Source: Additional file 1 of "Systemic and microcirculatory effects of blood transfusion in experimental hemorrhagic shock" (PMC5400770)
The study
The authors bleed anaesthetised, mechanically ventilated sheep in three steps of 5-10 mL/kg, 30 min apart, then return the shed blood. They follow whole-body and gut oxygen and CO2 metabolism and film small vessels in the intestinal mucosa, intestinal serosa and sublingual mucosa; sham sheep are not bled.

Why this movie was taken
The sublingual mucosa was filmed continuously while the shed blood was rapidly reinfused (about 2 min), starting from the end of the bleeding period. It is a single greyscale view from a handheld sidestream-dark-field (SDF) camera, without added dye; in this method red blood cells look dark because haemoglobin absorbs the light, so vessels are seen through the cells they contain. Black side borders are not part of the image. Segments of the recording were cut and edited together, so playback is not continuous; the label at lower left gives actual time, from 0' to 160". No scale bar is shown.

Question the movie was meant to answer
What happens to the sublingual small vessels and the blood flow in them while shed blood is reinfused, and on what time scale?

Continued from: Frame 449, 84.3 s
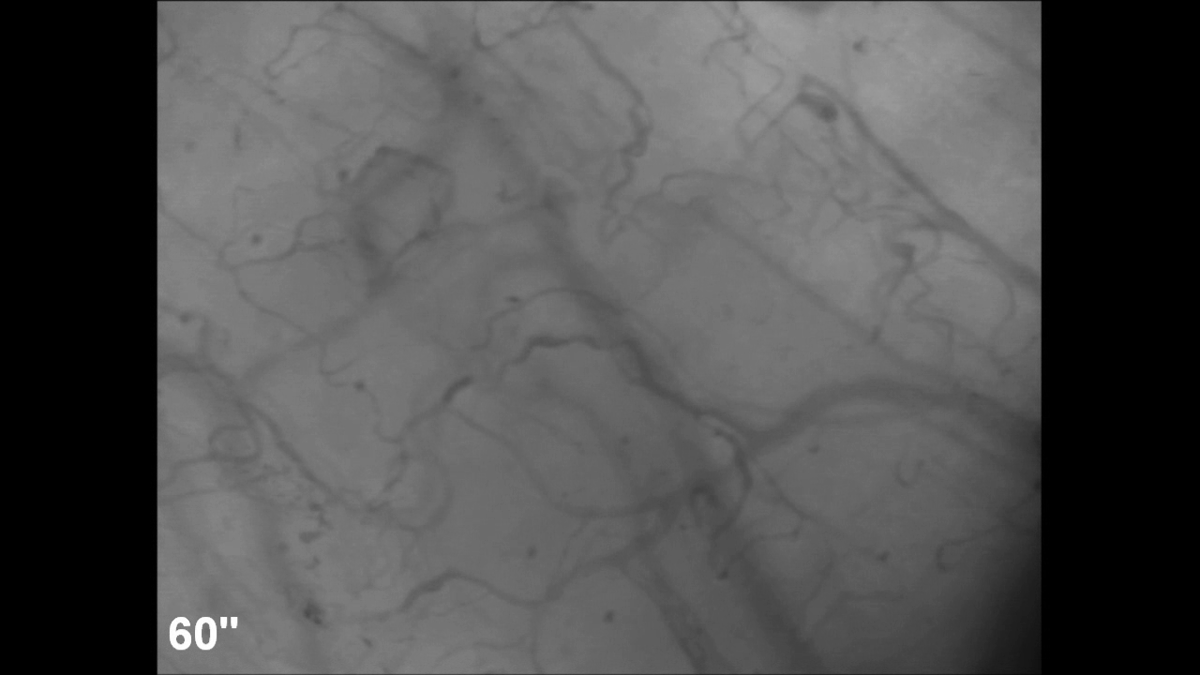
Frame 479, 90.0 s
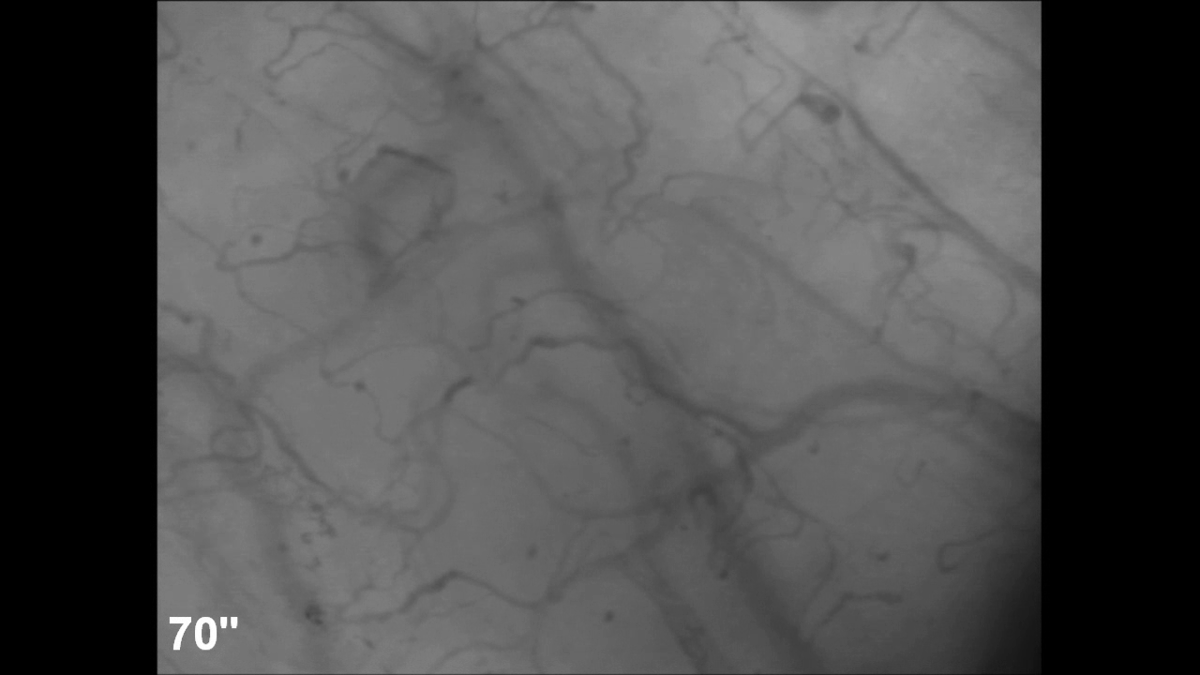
At 70 seconds of reinfusion, red cells hold the network they reached at 60 seconds: the total length of visible columns has not changed, so the rapid phase of refilling seems to be over in this field. Capillary columns are no thinner overall, and the plug beside the upper-right trunk is about as large as before.

The exceptions are local. The upper part of the upper-right trunk, reduced to a faint line at 60 seconds, is darkening again, so that loss was probably intermittent filling or focus rather than closure. Below the curved trunk, the branch that bends down from the thread to the outlying segment becomes more continuous, and the far hooked capillary stays filled. The smaller hook nearer the trunk remains pale, although the thread beside it holds, so one branch can stay nearly empty of red cells while its neighbours are supplied. Plasma skimming at branch points would produce that. Flow speed remains unmeasured.

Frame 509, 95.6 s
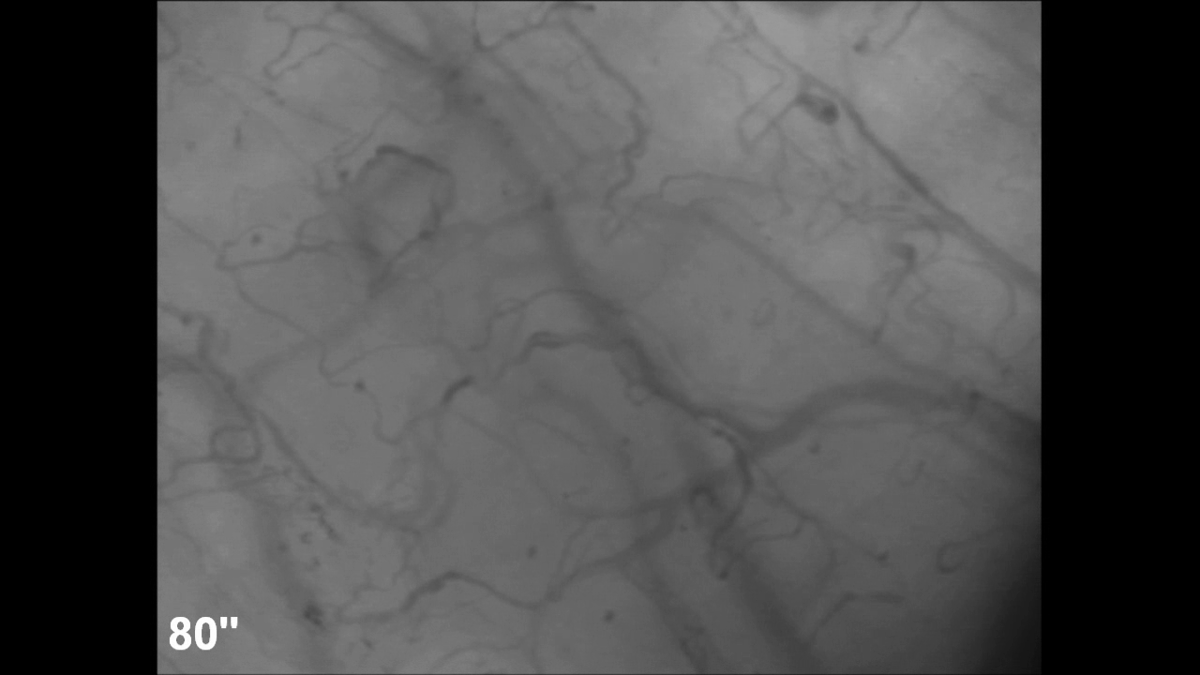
By 80 seconds of reinfusion, the network is holding the filling it had, and the only clear gain is in one trunk. The upper part of the upper-right trunk carries about twice the contrast it had at 60 seconds, so the dark column again runs along its whole visible length. This supports intermittent filling or focus rather than closure, and it shows that a vessel wider than a capillary can also lose and regain its red cells.

Elsewhere the branches are steady. Below the curved trunk, the looped vessel under the trunk junction, the thread leaving it, that thread's downward bend and both limbs of the far hooked capillary all stay filled, while the smaller hook remains pale. The small round dot that the thread points at is fixed on the optics, so it is not where the capillary ends.

Most paths hold through the segment, suggesting steadier supply than earlier. The plug beside the upper-right trunk remains in place, so exchange there may be slow, but speed is unmeasured.

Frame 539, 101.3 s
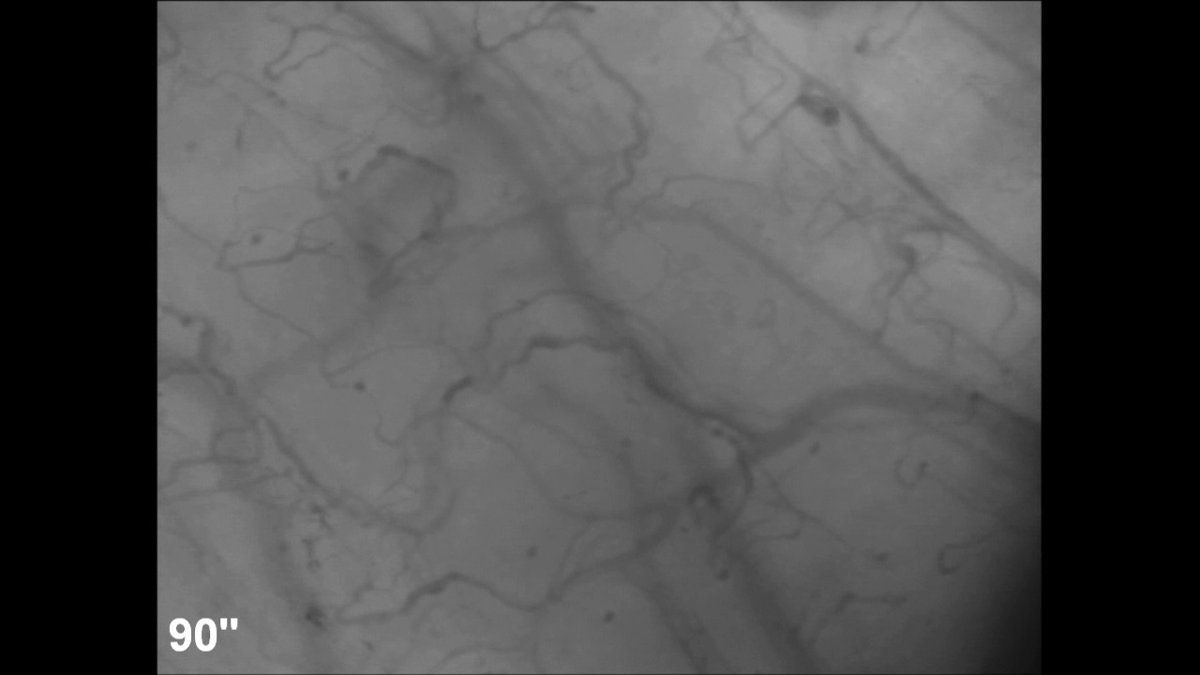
By 90 seconds of reinfusion, neighbouring branches below the curved trunk have exchanged red cells while most of the network stays filled. The branch that bends down from the thread to the outlying segment has emptied almost to background, although the thread feeding it is as dark as before. In contrast, the smaller hook nearer the curved trunk is again a dark loop with a thin tail. Below the upper-right trunk, the column under a dense clump continues into a winding capillary. Red cells entering one branch while plasma fills the next would produce this without either vessel closing.

The looped vessel below the trunk junction also thins in its lower part. The far hooked capillary and the ring at the lower-left island keep their columns. Broad, deeper vessels in the upper field look different after the cut, so a focus change could contribute, but it would not empty one branch and fill its neighbour so selectively.

Within the segment these paths hold, consistent with steadier supply. The plug persists, but flow speed is unmeasured.

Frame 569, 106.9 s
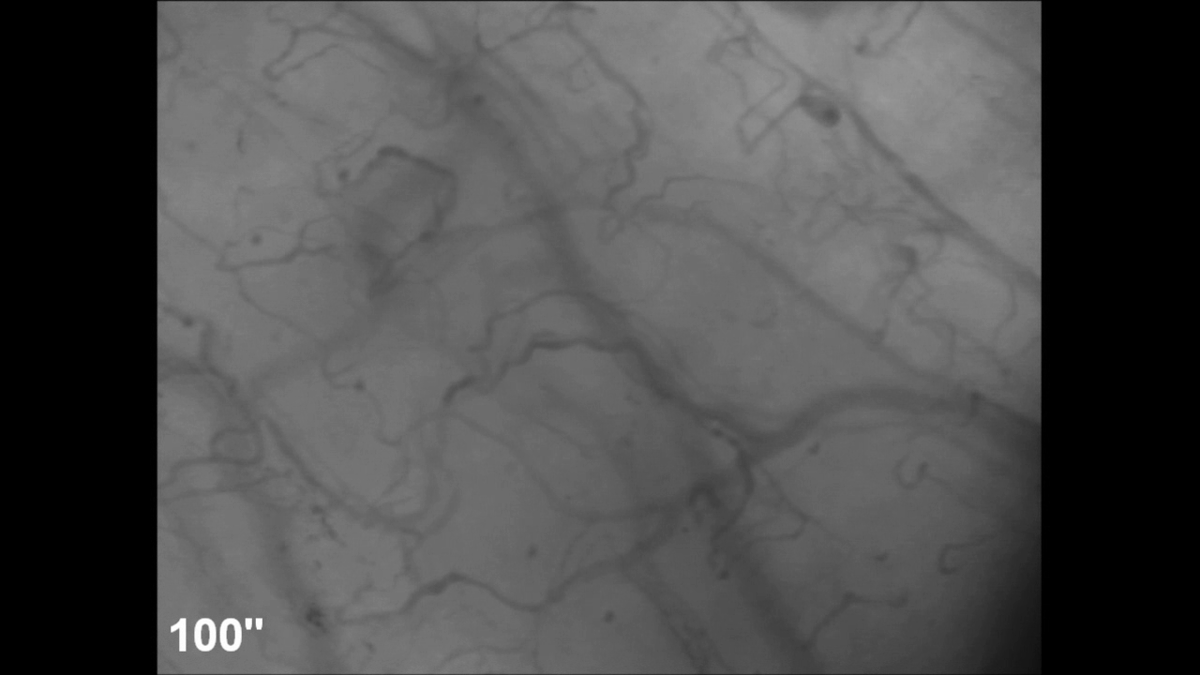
By 100 seconds of reinfusion, red cells keep most of the network filled, while individual branches still gain or lose their columns. The looped vessel at the trunk junction and the segment farther out below the curved trunk are darker, and the smaller hook stays full. The downward bend between the thread and that segment is still empty, so this branch has gone without visible red cells at two successive time points. Either it carries plasma, or cells now reach the outlying segment by another route.

At the lower-left island, the ring-shaped capillary is slightly darker. The clump below the upper-right trunk has thinned along its tail. Stronger inflow could be dispersing packed cells, but plasma gaps or a focus change at the cut could contribute.

Within the segment most paths hold, fitting steadier supply. The plug beside the upper-right trunk is unchanged, so recovery is still uneven; flow speed remains unmeasured.

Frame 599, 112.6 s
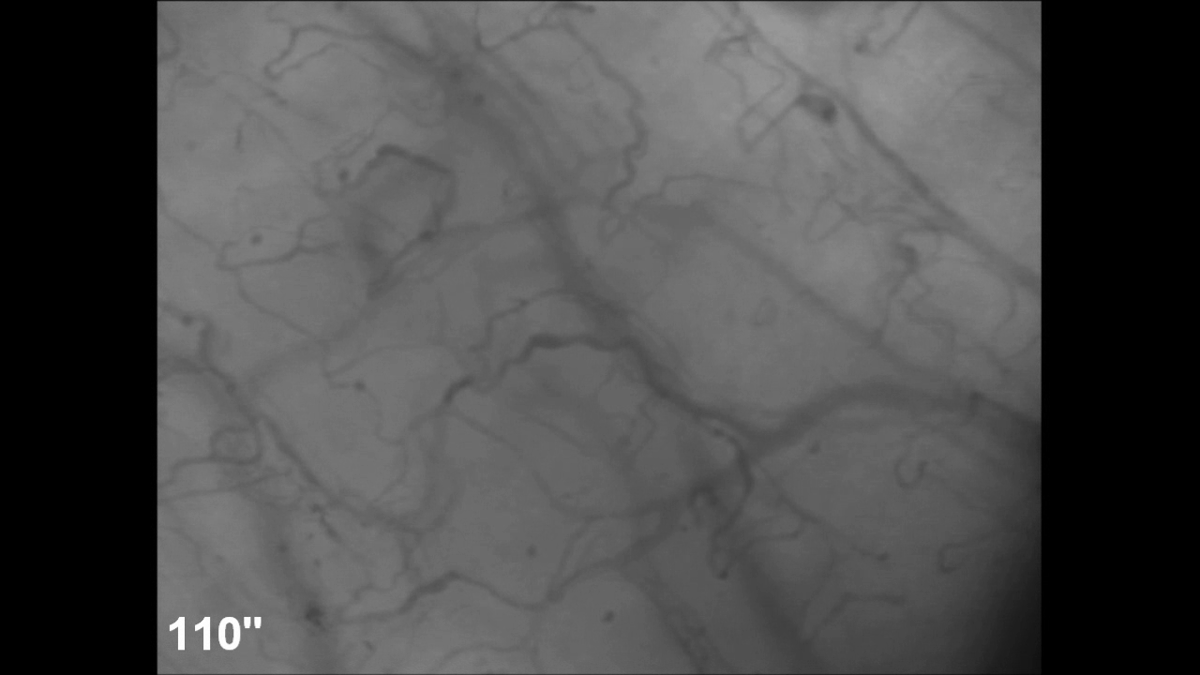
By 110 seconds of reinfusion, red cells continue to supply most of the network, and the total length of visible columns is level, but two branches have clearly filled. Below the curved trunk, the bend running down from the thread to the outlying segment, empty at 90 and 100 seconds, again carries a continuous column, so that gap was probably plasma or sparse cells in an open capillary. The outlying segment and the looped vessel at the junction are a little paler at the same time, as if cells were shared out again.

Beneath the dark central capillary, fine threads now descend to a small hairpin in tissue that had looked nearly empty. Both changes appear at the cut, and a slight focus change could help reveal such fine vessels, but the bend is no finer than its neighbours, which kept their contrast throughout.

Within the segment most paths hold, so supply is steady overall. The plug beside the upper-right trunk is unchanged. Flow speed remains unmeasured.

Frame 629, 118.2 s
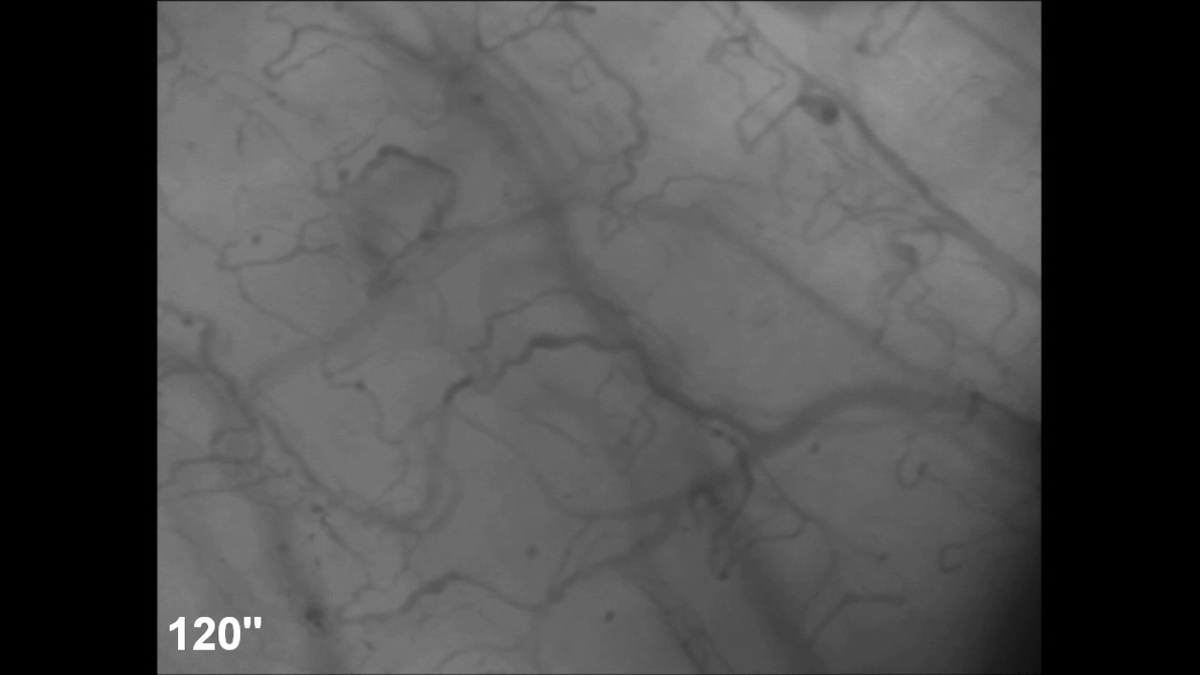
At 120 seconds, about when reinfusion was due to finish, red cells keep most of the network supplied, and the bed has changed very little since 110 seconds. Below the curved trunk, the thread from the trunk junction and its downward bend both carry columns, and the fine hairpin beneath the dark central capillary is still there, so the branches that filled at 110 seconds have kept their red cells across a cut. The clearest gain is in the upper-right trunk just past the plug, where the column is somewhat darker.

Filling therefore looks close to a plateau: nearly every path visible now was visible ten seconds ago. That would fit driving pressure and inflow levelling off as the last of the shed blood is returned, but neither is measured here.

Within the segment most paths hold. The plug beside the upper-right trunk persists; flow speed remains unmeasured.

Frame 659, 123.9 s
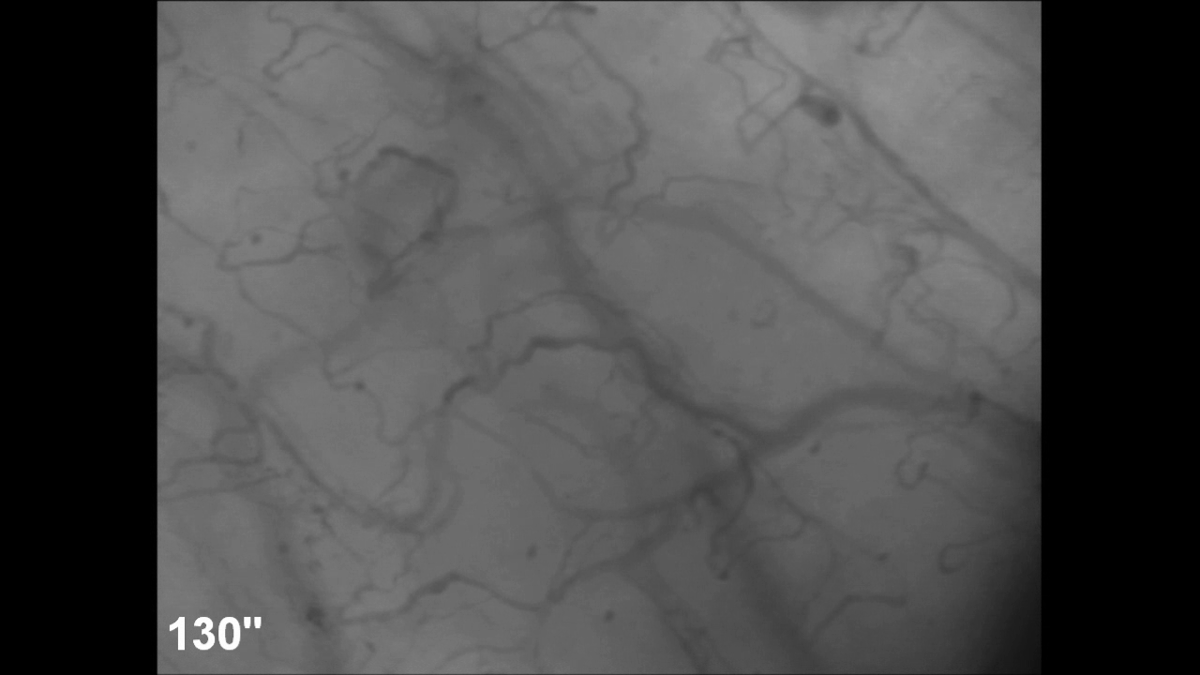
At 130 seconds, probably just after reinfusion has ended, red cells still fill most of the network, so the recovery is being held at least briefly. The bed changes less here than at nearly any earlier step. Below the curved trunk, the thread from the trunk junction and its downward bend both stay filled throughout the segment, so the two branches carry cells together.

The small hook nearby gains slightly, with a fuller arch and a clear tail, and the fine hairpin beneath the dark central capillary persists. Beside the lower-left island, the small clumps have rearranged, as slow packed cells shifting in a side branch would do. Slightly shallower focus could contribute to these differences.

Holding this filling without further blood fits restored volume and pressure keeping the capillaries supplied, although neither was measured. The plug beside the upper-right trunk is unchanged, so exchange there is probably still slow; flow speed remains unmeasured.

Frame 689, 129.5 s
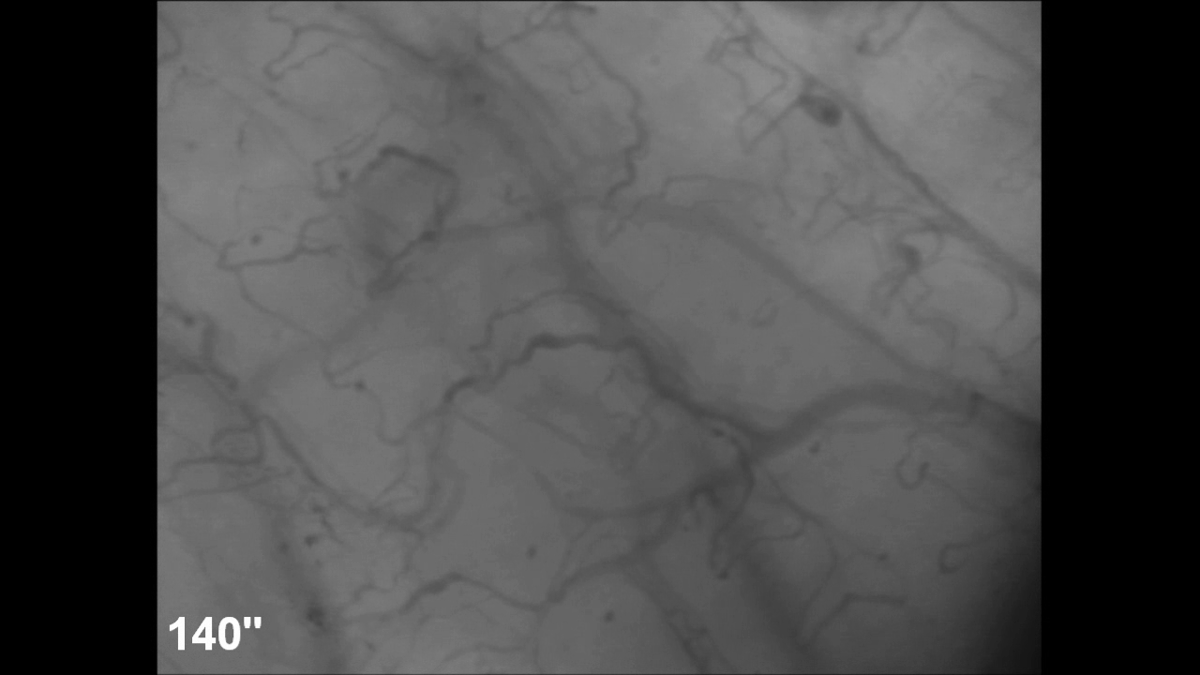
At 140 seconds, by which time reinfusion has probably finished, red cells still occupy most of the network, so the regained filling has not been lost. The paths below the curved trunk are steady: the thread from the trunk junction, its downward bend, the small hook and the far hook all keep their columns, as does the fine hairpin beneath the dark central capillary. The angular capillary left of the upper-right plug also keeps its outline.

Two small branches do change, both at the cut. Below the upper-right trunk, the short dense column linking the clump's winding capillary to the oblique trunk beneath it has gone, leaving a hooked end, so that connection has probably filled with plasma. Near the lower-left island, a dense clump has formed beside a short thread and then stays put, suggesting cells packed in a slow side branch. Focus could contribute, although the vessels around each change look the same. The plug persists, and flow speed remains unmeasured.

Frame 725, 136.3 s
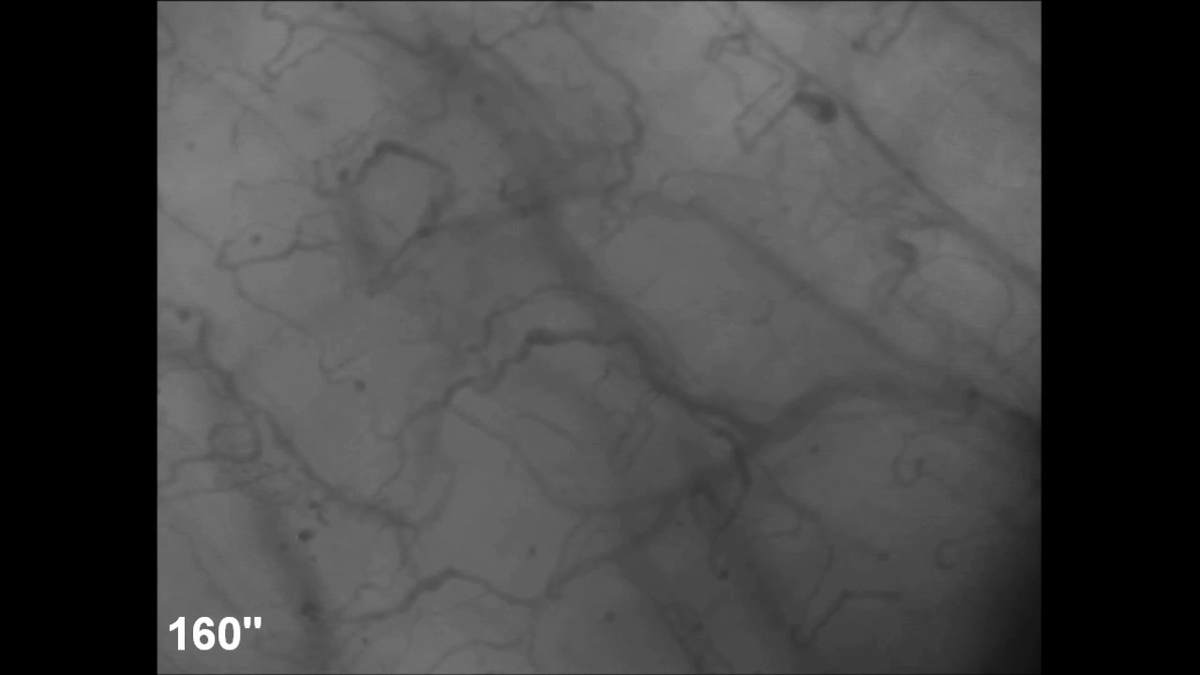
By 150 to 160 seconds, probably half a minute or more after reinfusion ended, red cells still occupy most of the network, so the regained filling has lasted at least this long. In the 150-second segment the small hook below the curved trunk is distinctly paler, having lost about half its contrast, although the vessels around it hold; a train of sparse cells would explain that. The clump near the lower-left island persists and is larger, so cells there are probably packed and slow to leave. The angular capillary beside the upper-right plug stays filled.

At the cut to 160 seconds the mucosa has slid and the broad, deeper vessels cross at a slightly different place, so the probe or the tissue has moved. I would therefore not read the softer detail, the paler fine threads or a small ring at the central trunk crossing as firm gains or losses. The plug remains: recovery is broad, but flow speed is still unmeasured.

